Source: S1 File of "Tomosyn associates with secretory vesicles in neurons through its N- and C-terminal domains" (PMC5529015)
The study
The authors express fluorescently tagged tomosyn, a regulator of vesicle secretion that has no membrane anchor, in cultured mouse hippocampal neurons and study where it is located in living cells.

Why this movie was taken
It is part of the live imaging of full-length tomosyn-1 alongside a vesicle marker. Neurons at 15 days in vitro, apparently wild type and grown on a layer of rat glia, express two lentiviral constructs: EYFP-tomosyn-m1 (green, a tomosyn-1 splice variant) and synapsin-mCherry (red, a synaptic vesicle marker). It is a single two-colour merged panel. The two colours were taken one after the other, at room temperature, with excitatory transmission blocked. The caption gives 60 frames at 1 Hz; the file holds 98 frames (about 94 distinct), so the time per file frame is unsure. No clock or scale bar is visible in the frames supplied. Some recordings in the study included electrical stimulation; whether this one did is not stated.

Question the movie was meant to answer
How are tomosyn-1 and synapsin distributed along the neurites over time, and how do their signals relate to each other?

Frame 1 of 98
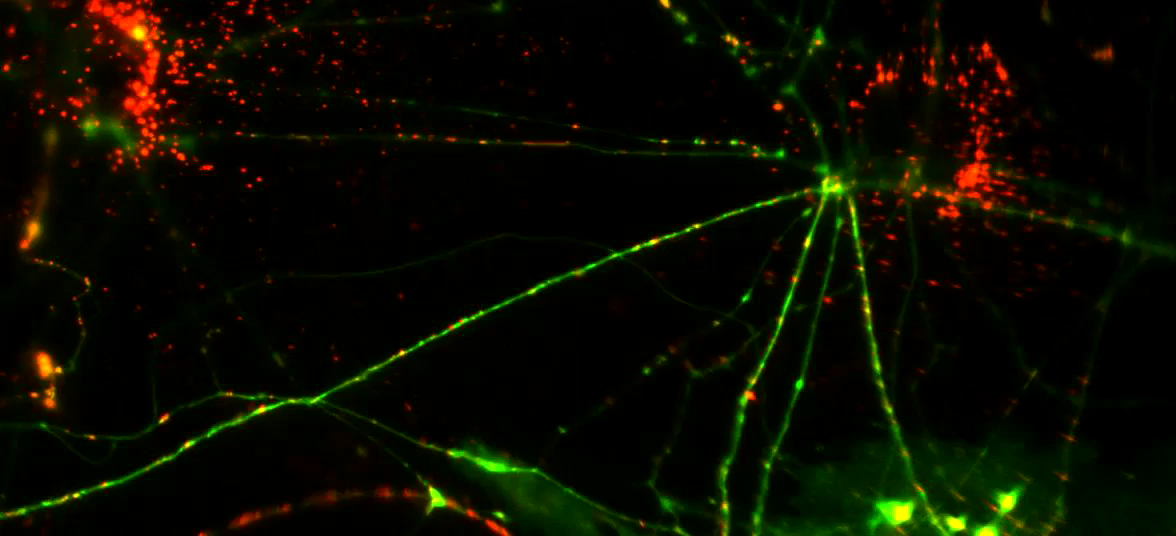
Hippocampal axons extend across the glial layer as thin processes, some bundled, that converge on a bright junction and fan out again. Along such axons, synaptic vesicles gather in boutons, where SNARE proteins (syntaxin and SNAP-25 on the plasma membrane, synaptobrevin on the vesicle) zip together to drive release. From other work, tomosyn carries a synaptobrevin-like SNARE motif and restrains fusion. It was long thought to compete with synaptobrevin; newer mouse work suggests instead that it binds the assembling complex and raises the fusion barrier without clearly changing priming (PMC10965968). Lacking a membrane anchor, it could diffuse in cytosol, bind plasma-membrane SNAREs or ride on vesicles. Synapsin coats vesicle clusters and so marks where vesicles are. The question is whether tomosyn stays with them, and whether either protein moves.

Now, tomosyn fills the neurites almost continuously, with brighter swellings, as expected if one pool is cytosolic or spread along the membrane and another is concentrated locally. Synapsin is more punctate. Many puncta coincide with tomosyn on the thick processes, but some varicosities are rich in tomosyn with little synapsin, so overlap is partial. The dense synapsin-channel granules away from tomosyn-positive neurites look unlike boutons; they are possibly mCherry held in lysosomes or autofluorescence in cell bodies or glia. One frame cannot separate resident clusters from travelling packets, and sequential colour capture could offset anything moving.

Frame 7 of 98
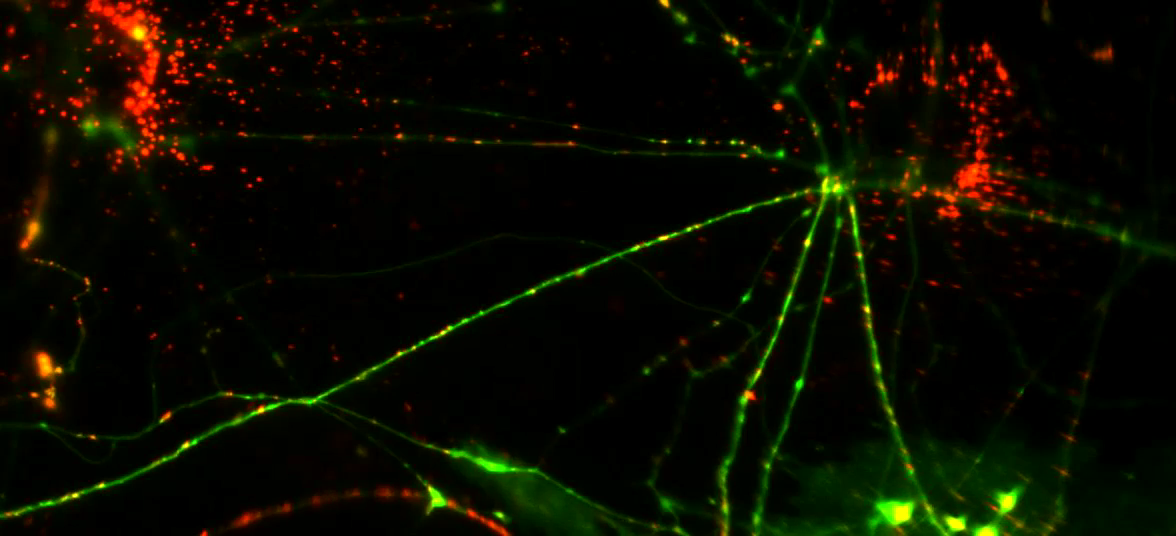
Axonal transport is already moving vesicle packets, and tomosyn goes with at least one of them. On the long bundle, a large spot bright in both proteins advances toward the junction and keeps both labels at every step. Larger swellings elsewhere hold their positions, as expected for vesicle clusters held at boutons.

On the rightmost process below the junction, a synapsin-rich packet covers about twice that distance toward the junction, with weaker tomosyn just behind it. On the faint branch left of the downward processes, a dimmer synapsin packet approaches a double-labelled bead. On the thin axon leading to the junction, an elongated synapsin-rich body with little tomosyn creeps toward the junction while a compact double-labelled spot moves away from it, so traffic runs both ways from the start.

Tomosyn also moves without much synapsin: a tomosyn-rich bead slides along the long bundle away from the junction. A discrete, directed bead argues against free diffusion, which would blur out; it could be another type of carrier. About three file frames in five are new images, so at 1 Hz a file frame is about 0.6 s and one-frame halts are repeats.

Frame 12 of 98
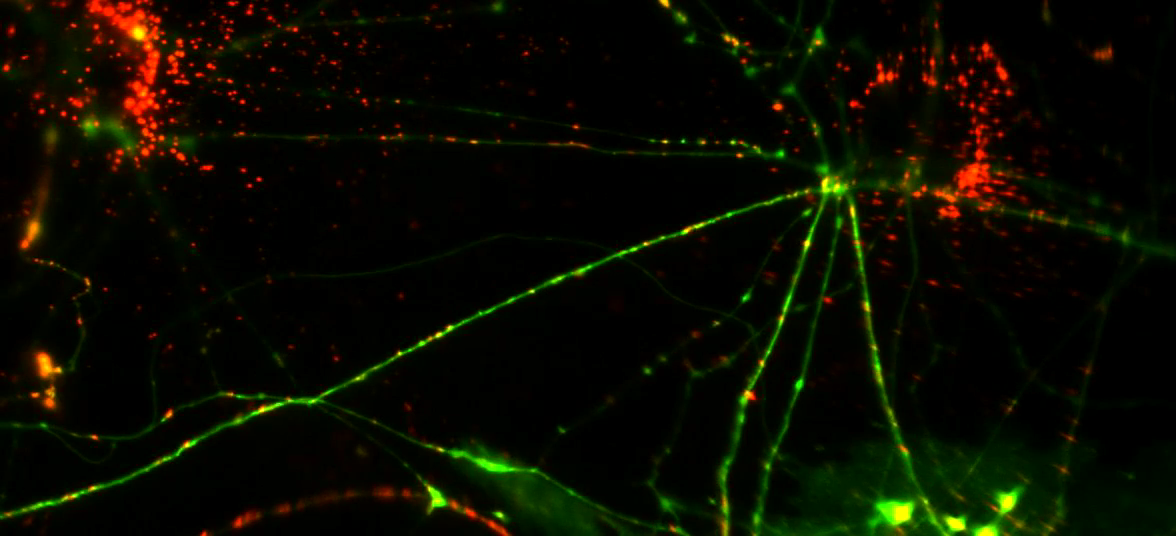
Axons carry synapsin packets toward the junction on several processes, and tomosyn travels with one of the clearest. On the long bundle, the spot containing both proteins advances further toward the junction and stays double-labelled. This is a good candidate for co-transport, as expected if tomosyn rides on vesicles or their carriers rather than only filling the cytosol. Beads are crowded here, so neighbouring spots could be confused.

On the rightmost process below the junction, the synapsin-rich packet with less tomosyn covers a somewhat shorter distance the same way, and the faint-branch packet keeps closing on its bead. Sustained displacement favours active transport over diffusion, but without known cell bodies it cannot be called anterograde or retrograde.

Direction is not uniform: the tomosyn-rich bead on the long bundle, poor in synapsin, keeps moving away from the junction, so tomosyn is not confined to synapsin packets. The large synapsin body beside the left process and the tomosyn-rich varicosity on the process next to it stay put, so a stationary pool persists beside the mobile one.

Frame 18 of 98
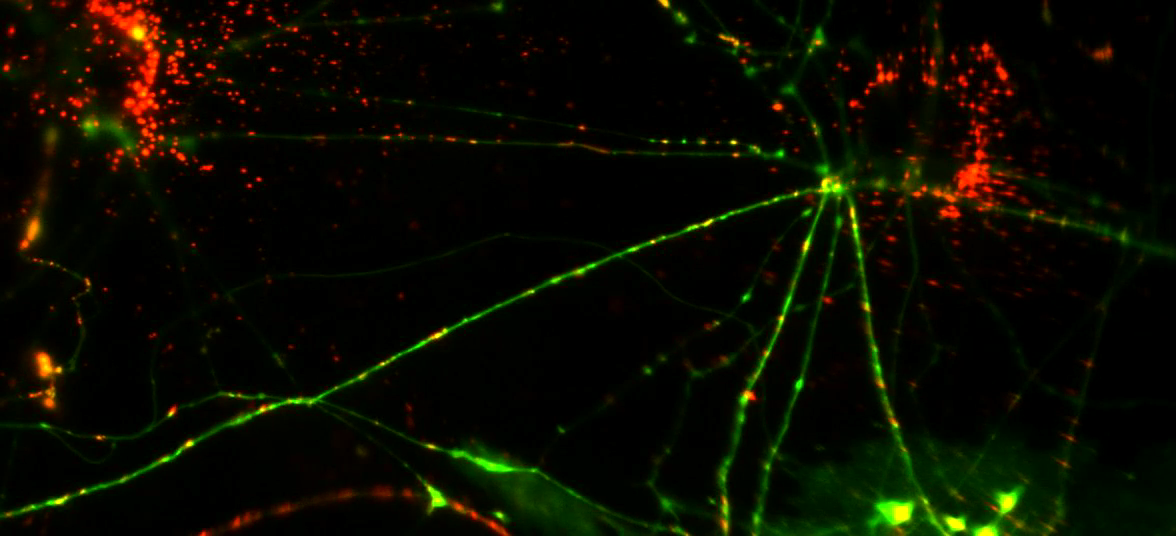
Motor-driven transport continues on the same axons, and the case for tomosyn and synapsin travelling together is now stronger. The packet carrying both proteins on the long bundle keeps advancing in small steps toward the junction, with its largest gain at the end, where it looks stretched or passes a neighbouring bead. The overlap persists across these steps, as expected if tomosyn is bound to the vesicle carrier itself; a crowded stationary tomosyn background could still contribute.

On the rightmost process, the synapsin-rich packet also climbs steadily toward the junction. The two packets approach from different sides while nearby swellings hold still, which rules out sample drift. The packet on the rightmost process remains poorer in tomosyn, so cargoes may differ in how much tomosyn they carry. The elongated synapsin-rich body on the thin axon creeps the same way.

The tomosyn-rich varicosity, the large synapsin body and the beads strung along the thin axon near the junction stay in place, so most of the concentrated protein remains resident.

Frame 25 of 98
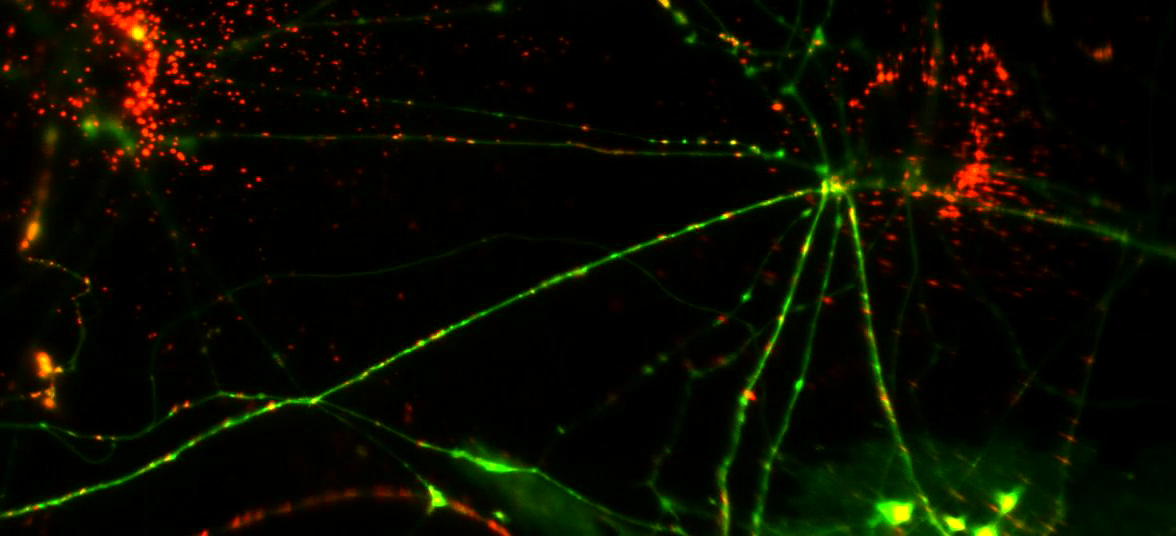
A moving synapsin packet on the faint branch now reaches a resident double-labelled bead and appears to collect its vesicles. The packet coincides with the bead for several frames, then emerges on the junction side brighter in synapsin than before. The bead loses most of its synapsin signal but keeps much of its tomosyn. This looks like exchange rather than chance passing: vesicles leave with the packet, while part of the local tomosyn stays, probably held on the plasma membrane or in the cytosol of the varicosity. In other hippocampal axons, mobile vesicles are exchanged between terminals in this way (PMC2908741).

The packet on the long bundle advances slowly, then speeds up over the last frames. It keeps tomosyn, which now sits slightly behind its synapsin, as expected if the two colours of a moving carrier are recorded one after the other.

On the rightmost process, the synapsin-rich packet keeps climbing and meets a double-labelled spot that is itself drifting away from the junction. On the leftmost thick process, two synapsin packets travelling in opposite directions meet. A double-labelled spot on the thin axon above the long bundle slips back briefly toward the junction, so short reversals do occur.

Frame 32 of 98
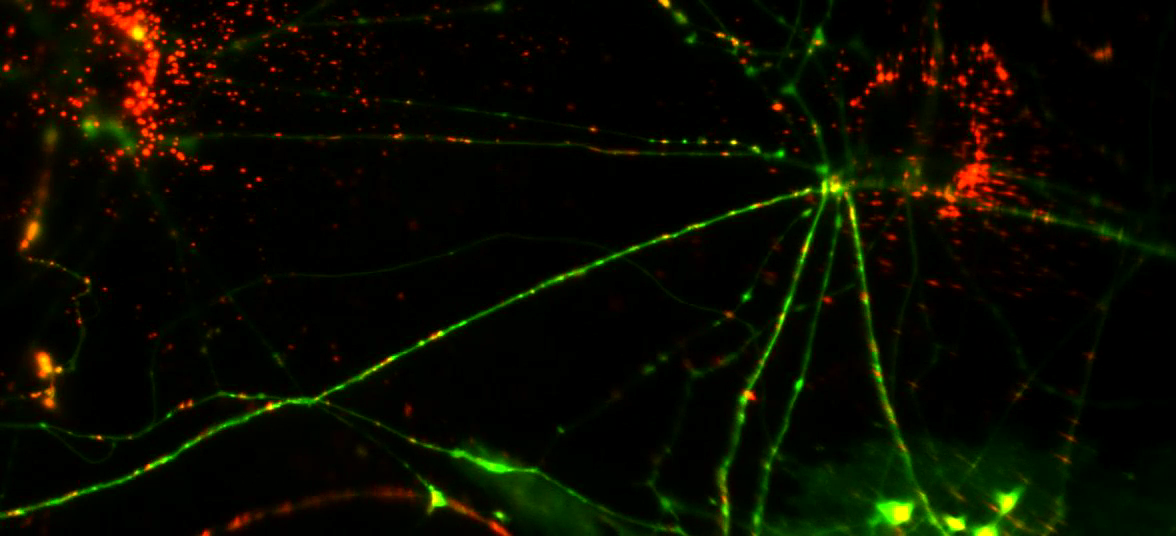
Vesicle transport toward the junction runs in several axons at once, with each packet moving at its own pace. On the rightmost process, a synapsin-rich spot makes a short hop toward the junction, and the packet below it climbs about twice as far. Such uneven progress along one process fits carriers that start and stall independently, not bulk flow.

The long-bundle packet advances steadily through the interval and keeps tomosyn slightly behind its synapsin, which supports co-transport. On the faint branch, the synapsin packet edges further from the bead it emptied, then nearly halts where two thin axons cross.

On the leftmost thick process, two synapsin packets separate again after meeting, one toward the junction and one away, probably by passing each other. On the long bundle and the rightmost process, beads rich in tomosyn but poor in synapsin also move, outward on the first and toward the junction on the second. Some tomosyn therefore travels on carriers that hold few synapsin-coated vesicles, perhaps another vesicle class. The tomosyn-rich varicosity and large synapsin body remain fixed.

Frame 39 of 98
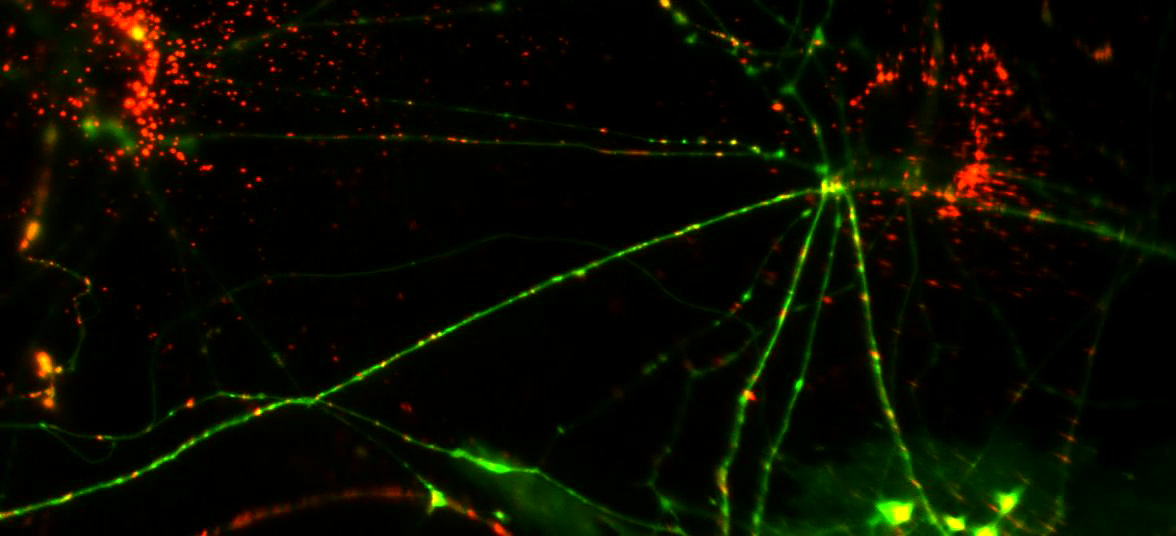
Vesicles leave the crossing on the faint branch and continue toward the junction. The synapsin packet sits there briefly, then stretches and moves on toward a second, brighter tomosyn bead nearer the junction, while the first bead stays behind. Axon crossings may slow carriers, but the direction has not changed.

The long-bundle packet keeps advancing toward the junction with tomosyn just behind its synapsin, further support for co-transport. On the thin axon above the long bundle, a double-labelled spot moves slowly away from the junction, so traffic is not all one-way.

On the rightmost process, the synapsin-rich packet reaches a resident tomosyn swelling and passes it with little loss of pace, while the swelling stays put. The synapsin-rich spot nearer the junction, which had hopped earlier, now holds its position together with local tomosyn; pausing or capture there cannot be told apart. The tomosyn-rich varicosity and large synapsin body remain fixed.

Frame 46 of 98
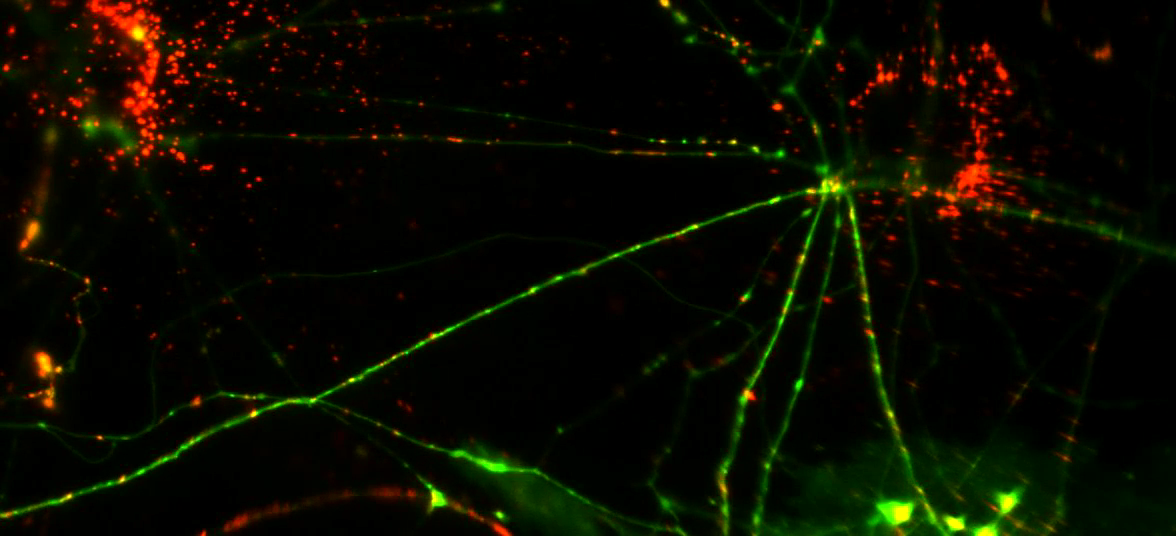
A vesicle packet moves clear of a resident tomosyn swelling, yet some tomosyn goes with it. On the rightmost process, the synapsin-rich packet travels on toward the junction in regular steps, leaving the swelling in place behind it. A second, weaker tomosyn signal follows just behind the packet at each step, as expected for a double-labelled carrier recorded one colour after the other. So two tomosyn pools separate here, one held at the swelling and one moving.

On the long bundle, the double-labelled packet completes its run into the junction, still carrying both proteins. It has crossed a long stretch of bundle without losing its tomosyn, which stationary background could not easily imitate.

On the faint branch, the synapsin packet closes on the second tomosyn bead, still moving toward the junction. On the leftmost thick process, a synapsin packet climbs clearly toward the junction; its tomosyn content is hard to judge against the filled axon. The tomosyn-rich varicosity and large synapsin body remain fixed.

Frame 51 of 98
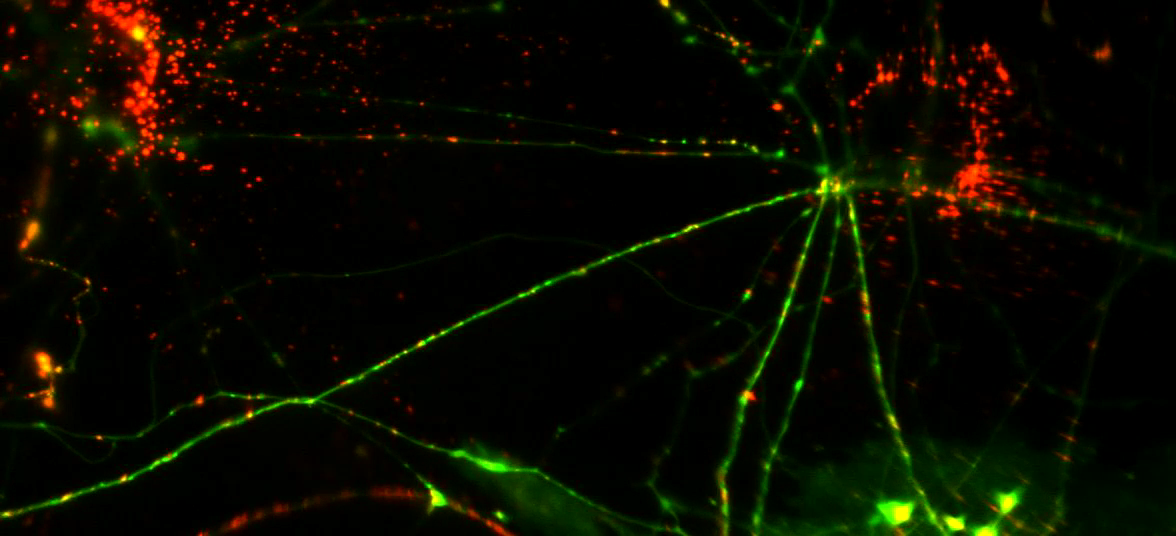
Vesicles on the faint branch pass through a second tomosyn-rich site, again without taking most of its tomosyn. The synapsin packet overlaps the bright tomosyn bead, then appears on its junction side while the bead stays put and keeps its brightness. The packet has travelled in one direction throughout, so this resident tomosyn neither stops nor reverses it.

On the rightmost process, the synapsin-rich packet steps toward the junction until its signal runs almost into a double-labelled spot ahead, which stays nearly in place. Contact alone is not evidence of capture, since the packet has already passed one tomosyn-rich swelling. A blurred synapsin patch also arrives at this site from the junction side, so opposing traffic converges here.

On the leftmost thick process, the synapsin packet continues toward the junction by a small step. On the long bundle, tomosyn-rich beads with little synapsin keep moving outward. The tomosyn-rich varicosity and large synapsin body remain fixed.

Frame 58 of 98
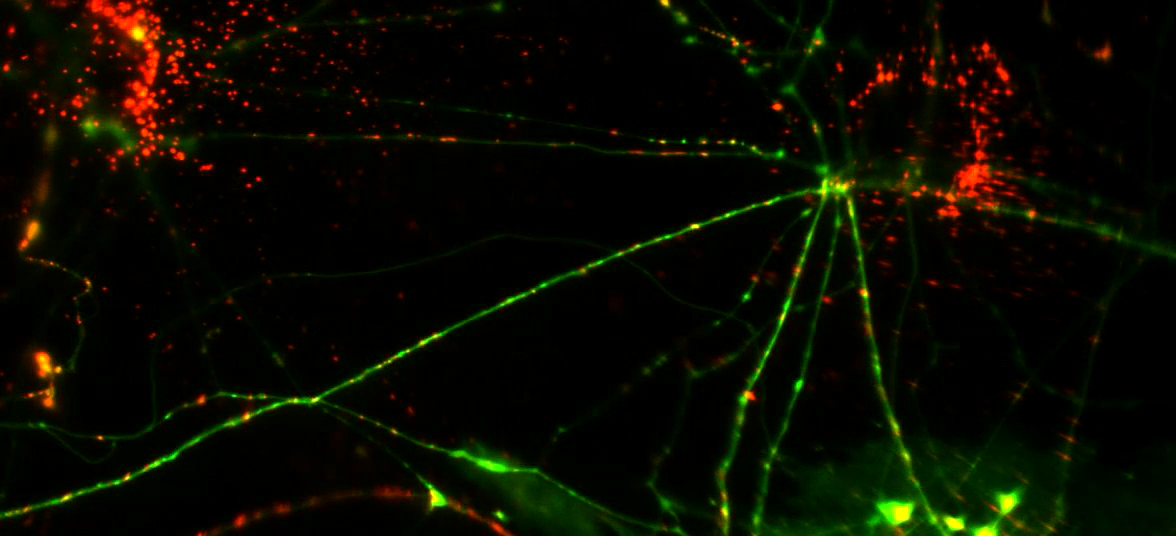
A travelling packet on the rightmost process meets a resident double-labelled cluster, and the combined spot begins to move. The two blend, then a compact spot carrying both proteins edges toward the junction. Behind it, a stretched synapsin-rich patch shifts away from the junction. That patch had approached from the junction side, so it is probably opposing traffic that crossed the site, although vesicles could be exchanged in the crowd. Fusion of the packet with the cluster and passage with pickup look alike so far.

On the faint branch, the synapsin packet pulls steadily away from the second tomosyn bead toward the junction while the bead stays put with its tomosyn undiminished. This strengthens the reading that much resident tomosyn is anchored to the site rather than to passing vesicles.

Lower on the rightmost process, a double-labelled spot drifts slowly but steadily away from the junction and keeps both signals, a modest co-transport case. On the leftmost thick process, the synapsin packet continues toward the junction. The tomosyn-rich varicosity and large synapsin body remain fixed.

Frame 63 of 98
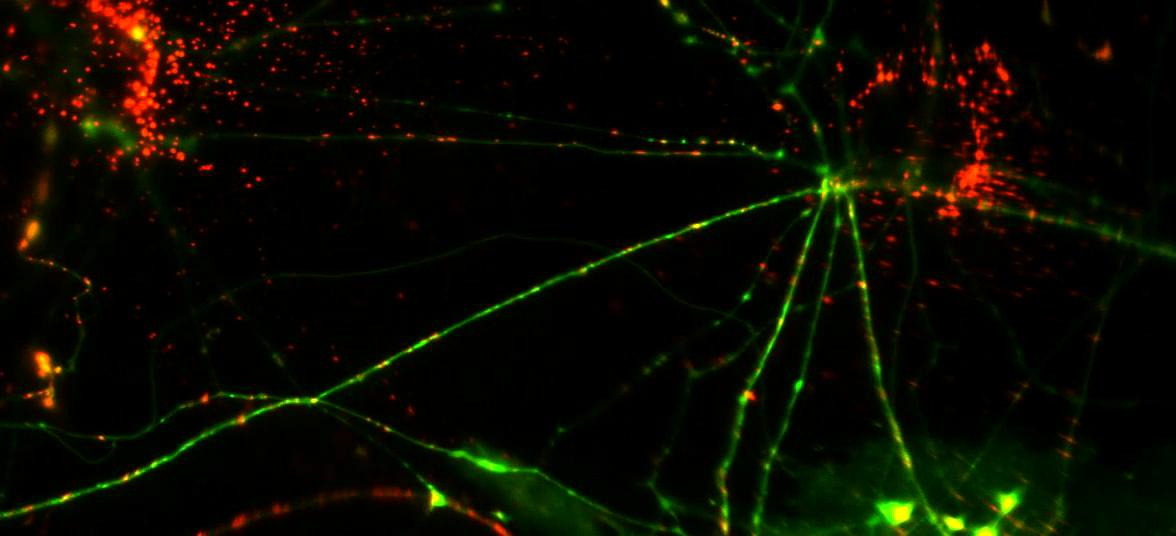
Vesicle transport carries a compact cluster bearing both proteins away from the crowded site on the rightmost process. It moves slowly toward the junction, and the place where the resident cluster had sat is now depleted of both proteins. The arriving packet therefore seems to have joined that cluster and taken it along. Tomosyn leaves with the vesicles here, as expected if this tomosyn is bound to them or their carrier. The stretched synapsin-rich patch goes the other way.

On the faint branch, the synapsin packet moves toward the junction faster than in its slow phase at the crossing. It carries only a weak tomosyn signal, close to what colour crosstalk might give, and the tomosyn bead stays put. Unequal tomosyn loading of vesicle carriers probably explains the contrast between the two processes.

On the thin branch feeding the lower fork of the long bundle, a small double-labelled carrier passes a tomosyn bead and runs toward a large, slower synapsin-rich packet ahead. The tomosyn-rich varicosity and large synapsin body remain fixed.

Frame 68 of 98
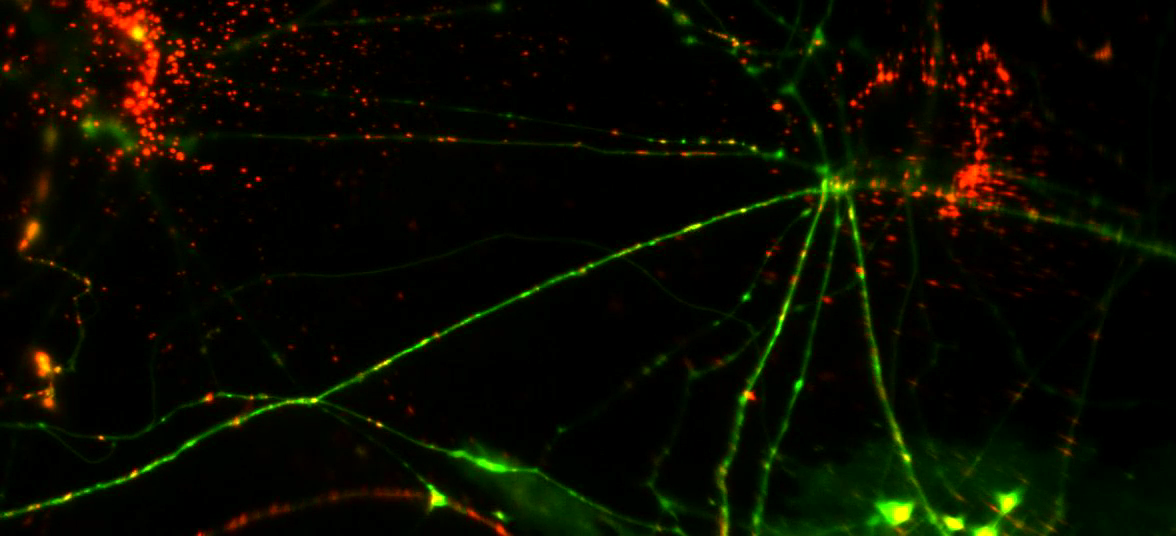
The compact spot on the rightmost process keeps moving toward the junction, and its labels partly separate along the direction of travel. It is held up briefly, then advances with synapsin leading and tomosyn just behind. Tomosyn trails other moving packets too, in both directions, while resident spots show no comparable offset. Sequential capture can therefore explain much of this split, so it does not argue against shared transport. A tomosyn-rich part of the cargo lagging behind could add to it.

On the thin branch feeding the lower fork, the small double-labelled carrier catches up with the large synapsin-rich packet and the two signals run together.

On the faint branch, the synapsin packet continues toward the junction with only weak tomosyn, and the resident bead stays behind. On the leftmost thick process, a synapsin-rich packet with weaker tomosyn emerges from the junction and moves outward. The tomosyn-rich varicosity and large synapsin body stay put, so concentrated tomosyn remains resident there.

